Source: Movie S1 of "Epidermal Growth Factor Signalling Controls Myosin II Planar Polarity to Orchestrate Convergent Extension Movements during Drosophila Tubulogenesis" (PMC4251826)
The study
The authors film the renal (Malpighian) tubules of living Drosophila embryos, tracking cells and disturbing signalling and the cytoskeleton, to ask how these single-layered epithelial tubes take their shape during mid-embryogenesis. Cell division in the tubules is already over by this period.

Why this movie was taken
It is part of the basic description of normal tubule development, with no experimental perturbation. The ctB-Gal4 driver expresses the red nuclear marker UAS-Stinger dsRed, shown in white, labelling nuclei of the anterior Malpighian tubule; membranes and lumen are not labelled. Part of the posterior tubule can be seen to the right from 60 min onwards. Single panel; each frame is a z-projection of a confocal stack (20× water objective), one every 45 s, with the printed clock running from 00:00 to 360:45 min. Anterior is left, dorsal is up. Scale bar 10 µm.

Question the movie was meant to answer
Do the shape, dimensions and position of the anterior tubule, and the arrangement of its nuclei, change over these 6 hours, and if so how and when?

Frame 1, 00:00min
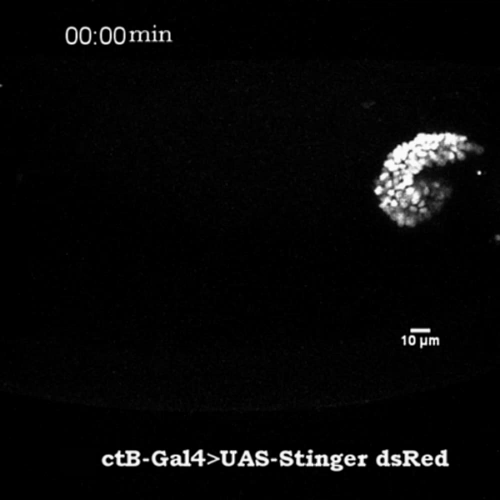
The Malpighian tubules are the fly's kidney: blind-ended, single-layered epithelial tubes that open into the gut at the midgut-hindgut junction and later secrete primary urine. From other work, they bud from the hindgut, gain cells by division, and then lengthen greatly without further division as cells intercalate, until two cells surround the lumen (PMC2941037, PMC3898071). The tip-cell lineage at the distal end secretes the EGF ligand Spitz, known to drive the earlier divisions (PMC3898071); EGF and cortical myosin II, which this study disturbs or films in companion movies, are candidates for orienting the rearrangement. Here ctB-Gal4 drives nuclear dsRed in the anterior tubule, so each nucleus stands in for one cell. With cell number fixed, any change in tube length or girth must come from cells moving past one another, changing shape or changing size.

At the start the tubule is still short and stout. It forms a hook in the posterior of the embryo, its convex bend facing anteriorly, roughly 15–20 µm thick and around 100 µm along its arc. Nuclei sit tightly packed, several abreast across the visible face, which suggests many cells around the circumference and little intercalation so far. The ventral arm is dimmer, probably because it lies deeper. The nuclei alone do not mark the two ends, but the authors' reconstruction of this same embryo puts the tip cell just beyond the posterior end of the dorsal arm, so that arm is distal and the ventral arm leads back toward the gut.

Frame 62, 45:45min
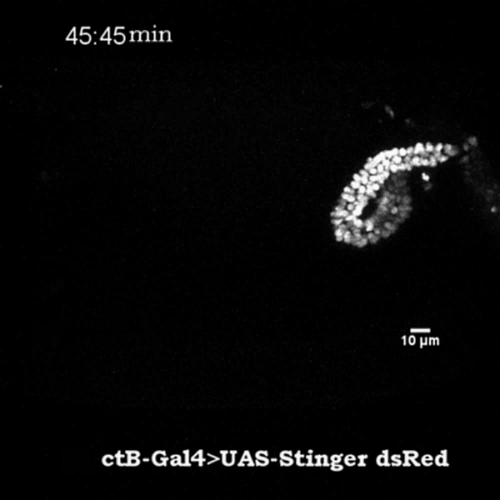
The tubule has begun to lengthen and narrow while its bend pushes forward, as expected if cells are intercalating around the circumference. The dorsal arm has slimmed from about 16 to 12 µm, and towards its posterior end only two or three nuclei now lie abreast where there were roughly four. With division over, that rearrangement is the most economical explanation, although single neighbour exchanges cannot be followed here and some cell stretching could contribute.

The bend has advanced about 20–25 µm anteriorly and 10 µm ventrally, about half of it in the last 15 minutes. The dorsal arm's posterior end also moved forward, by about 10 µm, so part of the advance is the organ or surrounding tissue shifting, and the rest is extension. The ventral arm still looks broad, suggesting that narrowing is uneven along the tube. The gap now opening beside the bend is probably space between the arms, not lumen. Faint nuclei appearing posteriorly may belong to the posterior tubule.

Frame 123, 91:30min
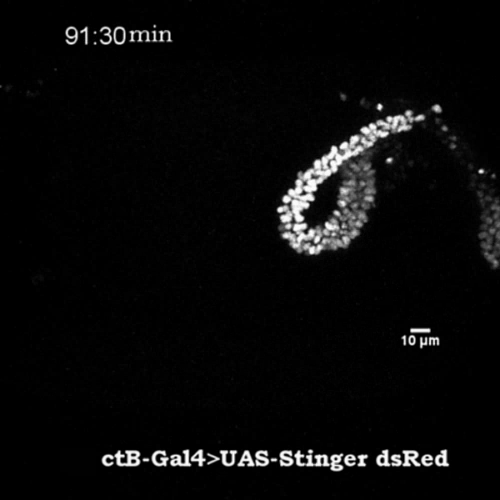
The tubule keeps lengthening and thinning, and its bend advances faster. The leading edge moves about 28 µm anteriorly, mostly after the first 15 minutes. The dorsal arm's posterior end also shifts, by about 18 µm anteriorly and 16 µm dorsally, so whole-organ or tissue movement contributes. Even so, the dorsal arm is about 15 µm longer along its curve, now about 10 µm thick with roughly two nuclei abreast, tapering to near single file at its posterior end. In the authors' reconstruction of this embryo, a set of distal cells tracked from the start now forms an arc about twice as long and clearly thinner, so intercalation is well supported here, although cell stretching is not excluded.

The ventral arm also lengthens, yet remains near 16 µm thick with about four nuclei abreast, so rearrangement runs ahead in the dorsal arm. That arm is the distal one: a separate bright nucleus about 10 µm beyond its posterior end matches the tip cell of the reconstruction. A signal spreading from the tip would fit this order, but nuclei alone cannot show it. The arms separate as the space inside the loop widens. The posterior nuclei now form a clear column, the posterior tubule.

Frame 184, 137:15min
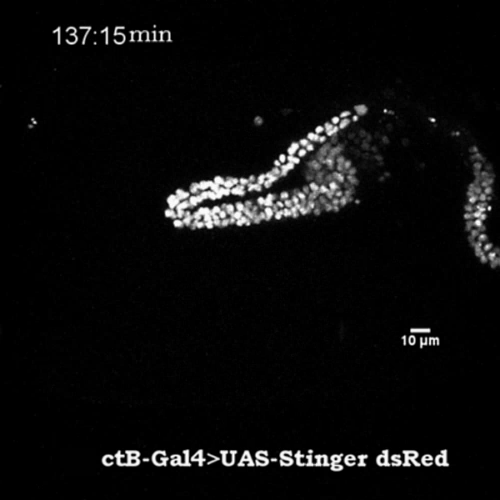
The tubule turns from a rounded hook into a long, narrow hairpin along the anterior-posterior axis, with its bend advancing about 58 µm, roughly twice as far as in the previous interval. After a slower first 7 minutes, it keeps going at over 1 µm/min. The ventral arm's posterior turn barely shifts until about 122 min, ending only 10 µm forward, so most of that arm's gain is true extension. The arm now thins to 12-13 µm behind the bend, with about three nuclei abreast, suggesting intercalation has spread there; near the posterior turn it stays broad.

The dorsal arm lengthens about 20 µm, and its posterior part becomes one to two nuclei wide. Its end moves about 30 µm anteriorly, mostly early, then slows, and from about 114 min the arm bends where its outer part angles dorsally. The end may be held back as the loop advances: in other work, tip cells grip alary muscles in turn while the bend is drawn forward by the BMP ligand Dpp (PMC3898071). The tip cell itself is probably not the large nucleus at the arm's end. The authors' reconstruction of this embryo places it about 15 µm farther posterior and dorsal, where a nucleus bright at about 99 min has faded to a faint spot by 114 min and is lost by the end of the interval.

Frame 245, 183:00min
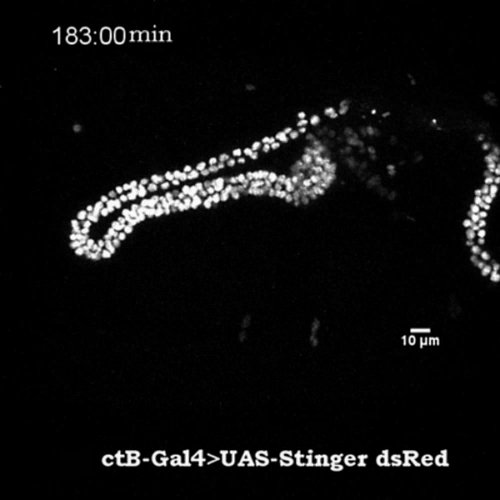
The tubule keeps lengthening, and intercalation has probably gone furthest in the dorsal arm, which gains about 40 µm along its curve and now has its nuclei in a staggered double row, loosening to nearly single file towards the posterior end. Gaps between nuclei have widened there, so cell stretching may contribute. The ventral arm gains a similar length while its posterior turn advances only about 10 µm. Narrowing to roughly 12 µm now reaches almost to that turn, where cells remain crowded. The posterior tubule thins too, so both tubules are remodelling.

The bend advances about 49 µm, slowing from roughly 1.4 to 0.7–1 µm/min, and from about 160 min veers ventrally while the loop opens behind it. This looks like steering along a path, although surrounding tissue could be displacing it. The dorsal arm's end moves only 8–9 µm as the arm's earlier bend straightens. Such straightening is consistent with tension between an advancing loop and a tethered end, but force is not measured here.

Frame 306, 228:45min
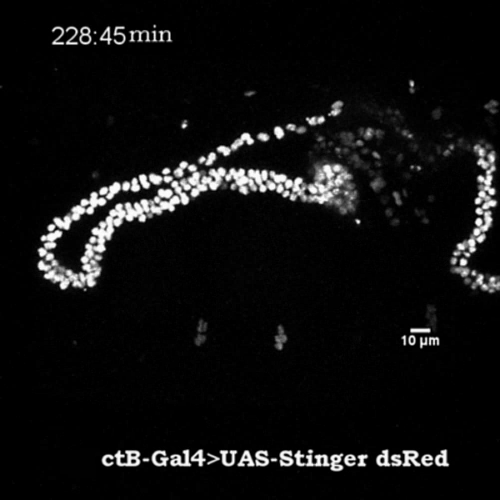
The tubule keeps elongating, but more slowly, and its bend changes course. It advances only about 16 µm anteriorly and 15 µm ventrally, with most of the ventral travel before about 205 min and most of the anterior travel after. The loop broadens into a blunt, downturned end, which fits continued steering, though shifting neighbouring organs could also shape it.

The dorsal arm gains roughly 20 µm while its posterior end stays almost fixed after the first 7 minutes, strengthening the case for tethering. Its outer nuclei now form a spaced single file. Paired cells can overlap in projection, but the wider gaps suggest that stretching adds to intercalation. The ventral arm, now about 10–11 µm thick and two to three nuclei abreast, continues to narrow.

Its posterior turn reverses, moving about 10 µm posteriorly, mainly after 205 min, and contracts into a compact cluster. Probably gut movement carries it back, or cells there feed into the arm; either way, part of the arm's lengthening now occurs rearward.

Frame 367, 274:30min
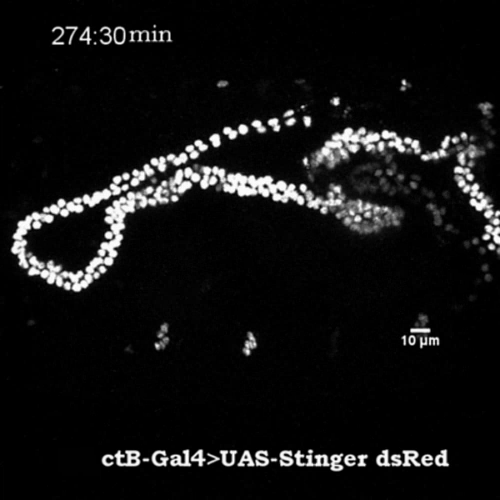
The anterior tubule still elongates, but growth now comes mainly from the ventral arm. It gains roughly 30 µm, slims to about two nuclei abreast over most of its length and narrows sharply where it meets the posterior cluster, consistent with late intercalation reaching its base. The dorsal arm hardly lengthens and stays a single or staggered double row, so its rearrangement may be nearly finished.

The dorsal arm's end stays put until about 233 min, then advances steadily by about 15 µm, near 0.4 µm/min, while labelled nuclei dorsal to the tubule shift by anything from about 4 to 14 µm. In other work, tip cells hold one alary muscle for about 30 min, then detach and re-attach to the next one anterior (PMC3898071). Such a release is likely here, although carriage by moving tissue could contribute and the muscles are unlabelled. The bend advances about 13 µm, no farther than some labelled nuclei outside the tubule, so much of that is probably carriage. Its loop roughly doubles in width.

The cluster instead travels posteriorly, mainly before about 252 min, then ventrally, elongating as it goes; gut movement probably carries it. A dorsal strand, faint at 228:45 and clear by about 237 min, joins the posterior tubule and by about 268 min curves toward the ventral arm's base. It is probably the posterior tubule's proximal part coming into view, since tubules of one side share a ureter (PMC6086663).

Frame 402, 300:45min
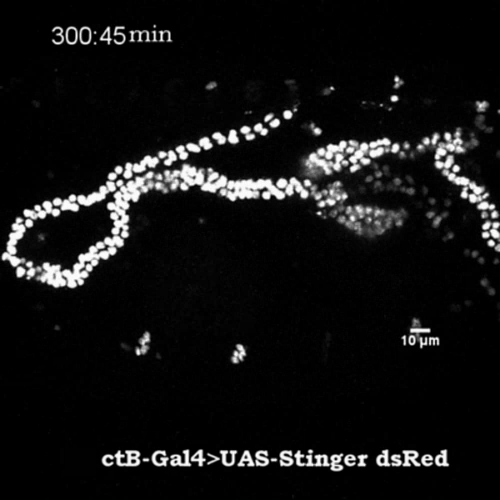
The anterior tubule has almost stopped elongating and is now mostly being bent and carried. Its dorsal arm does not lengthen and keeps its single or staggered double row of nuclei, supporting the earlier suggestion that intercalation there is nearly finished. The ventral arm gains perhaps 5–8 µm along its curve, a small change given the folding and depth. Its nuclei remain mostly two abreast, although the deeper stretch behind the loop still looks more crowded.

The bend advances only about 5 µm, no more than the 5–9 µm anterior shift of labelled nuclei ventral to the tubule, so active advance is not evident. The dorsal arm's end shifts about 10 µm anteriorly, while the posterior cluster barely moves. From about 288 min both arms develop kinks at the loop's neck, and the ventral arm grows wavier toward its base. Probably the tube is buckling as its end and the surrounding tissues shift, though neighbouring organs could be shaping it.

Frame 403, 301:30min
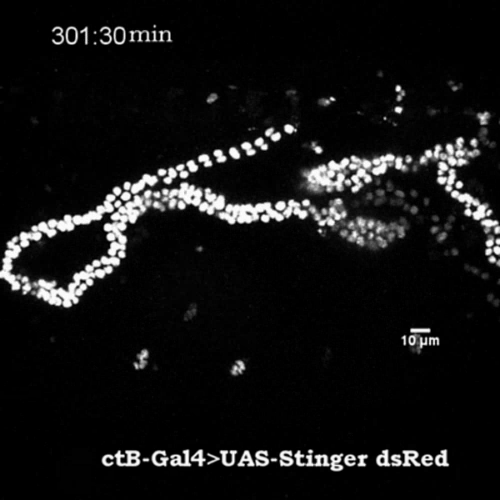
The whole field jolts ventrally in a single 45-second step, too fast for intercalation, so the tubule is being carried rather than remodelled. Its dorsal arm's end drops about 7 µm and the bend about 9 µm. Labelled nuclei outside the tubule, both dorsal and ventral to it, drop about 6–8 µm in the same direction, so most of this is embryo-wide movement, or a shift of the embryo relative to the microscope.

The ventral arm and loop travel 2–3 µm farther than most surrounding nuclei, and a faint cluster of nuclei appears ventral to the arm. That suggests the embryo rolled slightly, moving structures at different depths by different amounts. Early body-wall muscle twitching could be the cause, as embryos move late in development, but the muscles are unlabelled.

Both arms keep the same kinks, and many nuclei can be matched in the same paired or staggered order, so there is no evidence of further elongation or cell rearrangement.

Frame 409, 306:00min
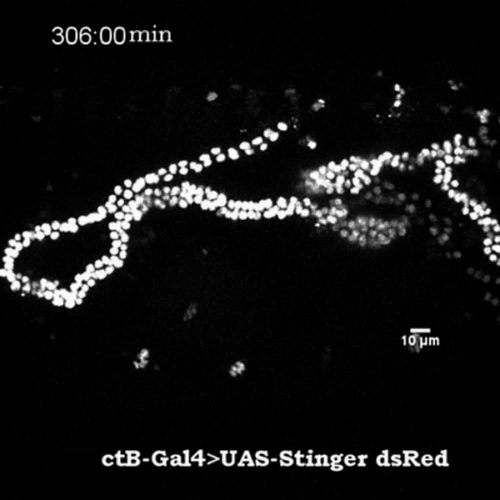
The anterior tubule holds its shape and the new position it reached in the jolt, with no sign of renewed elongation. The bend, the kinks at the loop's neck and the posterior cluster stay within about 1 µm of where they were. Both arms keep their nuclear order, with the dorsal arm in its staggered double row and the ventral arm mostly two abreast. Four and a half minutes is short for intercalation, so this shows only that none is evident.

The jolt has not reversed, which fits a lasting shift or roll of the embryo better than a single twitch that relaxes. Near 304:30 many nuclei inside and outside the tubule briefly look doubled, then recover. The embryo probably twitched while that stack was being recorded.

The one local change is at the dorsal arm's end, which shifts about 4 µm anteriorly. Two neighbouring non-tubule nuclear clusters move about 3–4 µm the same way, again suggesting attachment to, or carriage by, moving tissue.

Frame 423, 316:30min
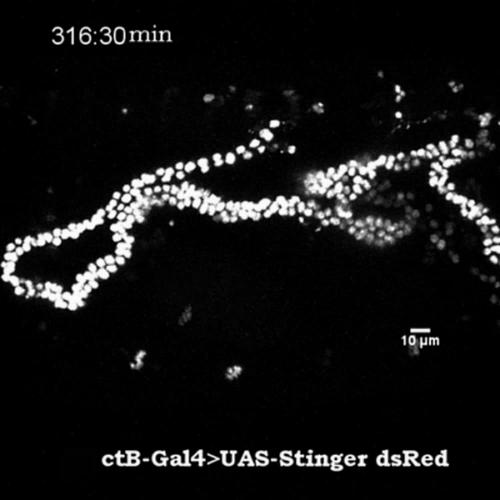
The anterior tubule is still being repositioned rather than elongated. Its dorsal arm stays in a single or staggered double row and its ventral arm remains mostly two abreast, so further intercalation is not evident. The loop keeps its kinks but its dorsal limb sags about 3 µm ventrally, slightly more than nearby non-tubule nuclei. The whole field drifts dorsally, then drops several micrometres after 315 min, again suggesting embryo movement.

The dorsal arm's end shifts about 4 µm anteriorly and tilts dorsally. A neighbouring non-tubule nuclear cluster travels steadily about 10 µm anteriorly, while others farther dorsally barely move. Local tissue is therefore shifting around the end, which weakens the idea of simple shared carriage but leaves attachment possible.

A lone bright spot ventral to the tubule moves about 20 µm dorsally and anteriorly toward it, roughly 2 µm/min. It is possibly a migrating haemocyte carrying engulfed dsRed; in other work, haemocytes deposit collagen IV around tubules, but its identity is unlabelled here.

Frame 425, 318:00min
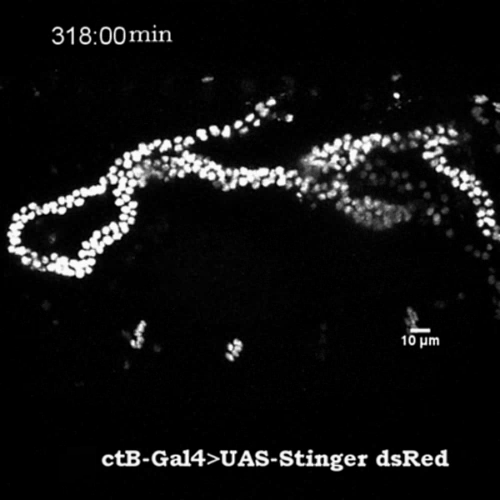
The embryo moves again, this time the opposite way to the jolt at 301:30, and the anterior tubule is carried with it. Its bend, ventral arm and posterior cluster move roughly 9–17 µm dorsally, as do labelled nuclei outside the tubule and the posterior tubule, within about 90 s. At 317:15 many nuclei appear doubled or smeared because the embryo moved during that stack, so those crowded cells are not new.

The displacement is uneven: the loop moves about 14–17 µm dorsally and the dorsal arm's end about 11 µm. The bend shifts about 3 µm posteriorly, while the posterior tubule shifts a similar distance anteriorly. That suggests a roll or slight shortening of the body, probably from muscle contraction, although muscles are unlabelled.

Both arms recover much the same nuclear order and kinks, so intercalation is not evident. The earlier shift, which I took as lasting, now looks more like one of a series of intermittent movements. The possible haemocyte can no longer be distinguished.

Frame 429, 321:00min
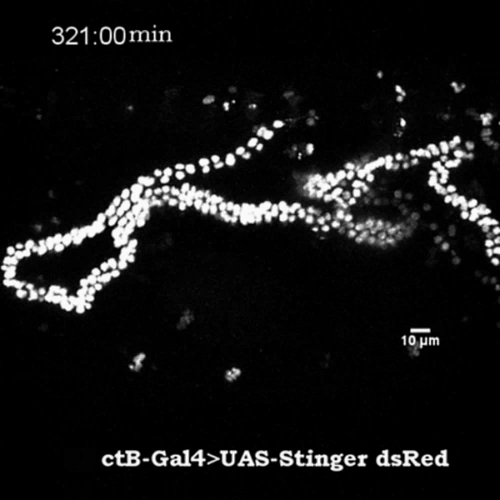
The anterior tubule sits still for about two minutes, then is carried back ventrally in one 45-second step, largely undoing the movement at about 317:15. Its loop and mid ventral arm drop about 17–18 µm, but its dorsal arm's end and posterior cluster drop only 10–11 µm. Nuclei outside the tubule drop about 10–16 µm, and the faint cluster ventral to the arm reappears, so this is again movement of the embryo.

The bend also shifts about 3 µm anteriorly, while the dorsal arm's end and posterior tubule shift 3–4 µm posteriorly, the mirror image of the earlier slight shortening. A body-wall contraction held for about three minutes and then relaxed would fit, though a passive roll back remains possible.

The crowded stretch behind the loop now resolves into two or three nuclei abreast. Cells could not intercalate that quickly, so its earlier crowding was partly depth and overlap, and that region was probably more rearranged than I suggested. The tubule flexes without evident growth.

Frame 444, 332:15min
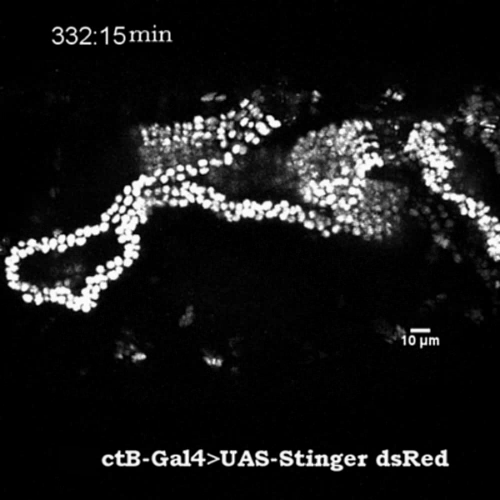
The anterior tubule rests for only about six minutes, then is jerked by two more embryo movements without evident growth or intercalation. From 321:45 to 327:00 the loop, its kinks and both arms barely shift. At 327:45 the tubule is about 10 µm farther ventral, and nuclei of the loop, its neck and the non-tubule clusters appear twice over. By 328:30 it has returned about half way and the doubling has gone, so this was a brief twitch recorded during the stack. Until 331:30 the nuclei again lie still, single or staggered in the dorsal arm and mostly two abreast in the ventral arm.

At 332:15 dense sheets of nuclei suddenly lie dorsal to the dorsal arm and around the posterior cluster. Division or intercalation could not create them in 45 seconds. Their stacked, regular rows, and the repeated streaks in non-tubule nuclei, suggest that cells were recorded several times as tissue moved during the stack, though gut or other deep labelled tissue swinging into view is possible.

The loop stays nearly in place, while two ventral non-tubule clusters smear and shift, one by about 10 µm. The posterior tubule's dorsal turn also appears farther anterior. A muscle contraction could cause both movements, but muscles are unlabelled.

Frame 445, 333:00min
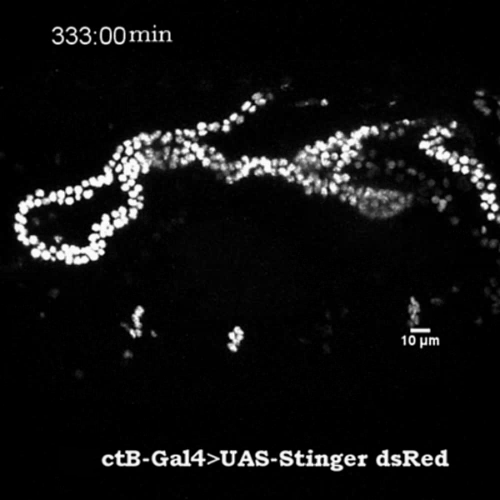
The embryo completes another abrupt movement, carrying the anterior tubule about 20 µm dorsally in 45 seconds. Its loop and mid ventral arm rise roughly 18–24 µm, and the posterior tubule's descending limb rises by a similar amount. Labelled nuclei ventral to the tubule rise about 10–17 µm, so this is mostly displacement of the body, with deeper or more mobile organs shifting farther. The bend also moves about 4–5 µm posteriorly. That resembles the slight shortening near 317:15, so another body-wall contraction is likely, though a roll could do the same.

The nuclear sheet dorsal to the dorsal arm has vanished and that around the posterior cluster has largely gone, strengthening the view that they were cells recorded repeatedly during motion. A dim, dense patch remains ventral to the cluster and could be residual smear or deep labelled tissue.

Both arms keep their paired or staggered nuclei and the kinks at the loop's neck. The tube has tolerated the jolt without visible rearrangement or growth.

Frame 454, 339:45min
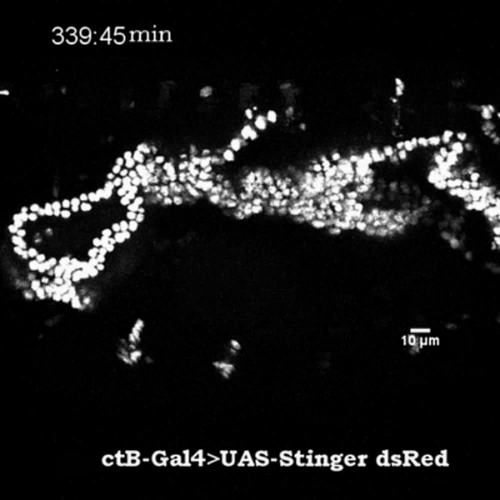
The embryo rests for about six minutes, twitches once, then moves abruptly, and the anterior tubule is carried along without evident remodelling. Until 339:00 the tubule and nuclei outside it drift about 5 µm ventrally together. Near 336:00 many nuclei look doubled, then recover by 337:30, fitting another brief muscle twitch, although muscles are unlabelled.

At 339:45 dense nuclei appear beneath the loop, behind its neck and around the posterior cluster. Cells could not divide or intercalate this fast, so motion during the stack probably recorded them repeatedly. The loop's upper limb stays in place, but the dorsal arm's end drops about 9 µm, and the arm looks steeper beyond the crowded stretch. Depths recorded before and after the movement probably differ, so this need not be a real bend.

The dim patch ventral to the posterior cluster stayed stable through the quiet period, so it was probably deep labelled tissue rather than the residual smear I considered.

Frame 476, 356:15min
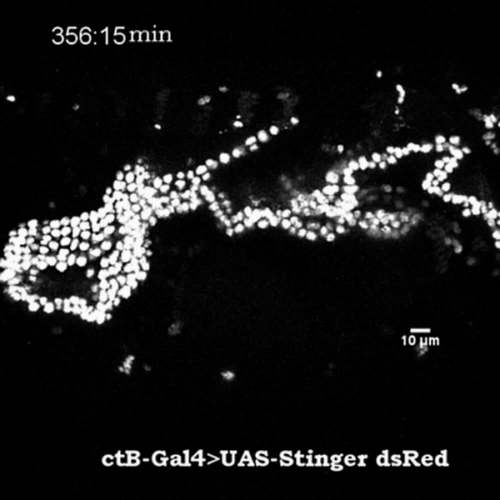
The anterior tubule keeps its arrangement through a burst of embryo movements, with no convincing growth or intercalation. By 342:45 the crowded nuclei and apparent steep turn of the dorsal arm have gone, supporting my reading that mixed recording positions created them. Both arms then stay nearly still, with their paired or staggered nuclei, until 350:15.

At 351:00 rows of repeated nuclei appear behind the loop's neck, and by 351:45 the loop and ventral arm sit about 9–11 µm farther dorsally. They hold there until 353:15, so the smear clears but the shift does not reverse. The embryo then moves in nearly every stack: the tubule rises another 5–7 µm by 354:00, drops about 16–20 µm, rises about 8–9 µm, and drops about 14 µm again by 356:15. Such alternation suggests repeated body-wall contractions and relaxations, though muscles are unlabelled.

At 356:15 the loop's upper limb appears four or five nuclei wide. Cells cannot divide or un-intercalate that fast, so its rows were probably recorded repeatedly while moving ventrally. The dorsal arm's outer part lies straighter, in single file, probably pulled or repositioned. A lone bright spot inside the loop drifts about 7 µm posteriorly from 342:45 to 353:15, possibly a migrating haemocyte, though unidentified.

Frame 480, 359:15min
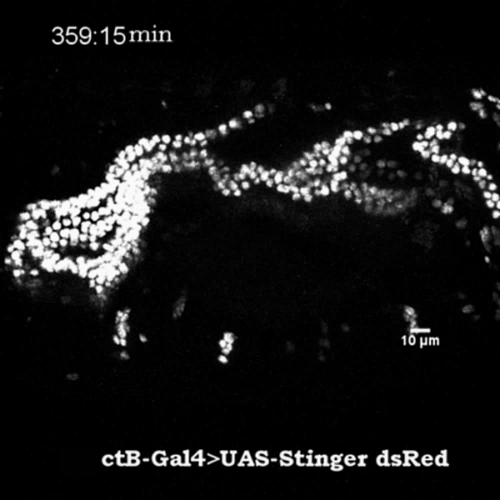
The anterior tubule passes through a short rest and then another abrupt embryo movement, with no evident growth or intercalation. By 357:00 the loop's upper limb has returned from four or five apparent nuclei across to a single or staggered row, which supports reading that thickening as the same cells recorded repeatedly. Until 358:30 both arms keep this order, and the possible haemocyte inside the loop barely moves.

At 359:15 the ventral arm and the kink in the posterior tubule sit about 20 µm farther dorsally, while ventral non-tubule nuclei rise about 15 µm. Those ventral nuclei become clearer and several dorsal spots fade, so the embryo probably rolled, perhaps driven by unlabelled body-wall muscle. The extra rows filling the loop appeared within 45 seconds, far too fast for cell rearrangement, and probably arise from movement during the stack. The dorsal arm seems to end about 12 µm farther anteriorly, but its dim last nuclei may have left the imaged depth, so this is not evidence of shortening.

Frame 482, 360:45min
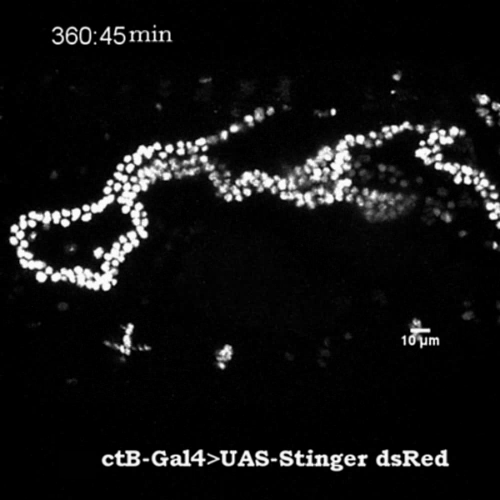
The anterior tubule settles again, and its thickened loop proves to be the same cells recorded repeatedly during movement. By 360:00 the rows filling the loop have gone, leaving a single or staggered file of nuclei in its upper limb and about two abreast in its lower limb. The whole field then sinks about 2–4 µm ventrally. One ventral non-tubule cluster gains streaked rows at 360:45, probably from another twitch, although muscles are unlabelled. One bright nucleus lies inside the loop against the ventral arm, but whether it belongs to the tubule or to a haemocyte is unclear.

Over six hours, the short, stout hook of roughly 100 µm has become a thin, looped tube of roughly 400 µm as projected, falling from about four or more nuclei abreast to one or two. With division over, intercalation explains this best, with some cell stretching likely. Most elongation came before about 275 min; later changes are mainly bending and carriage by embryo movements.

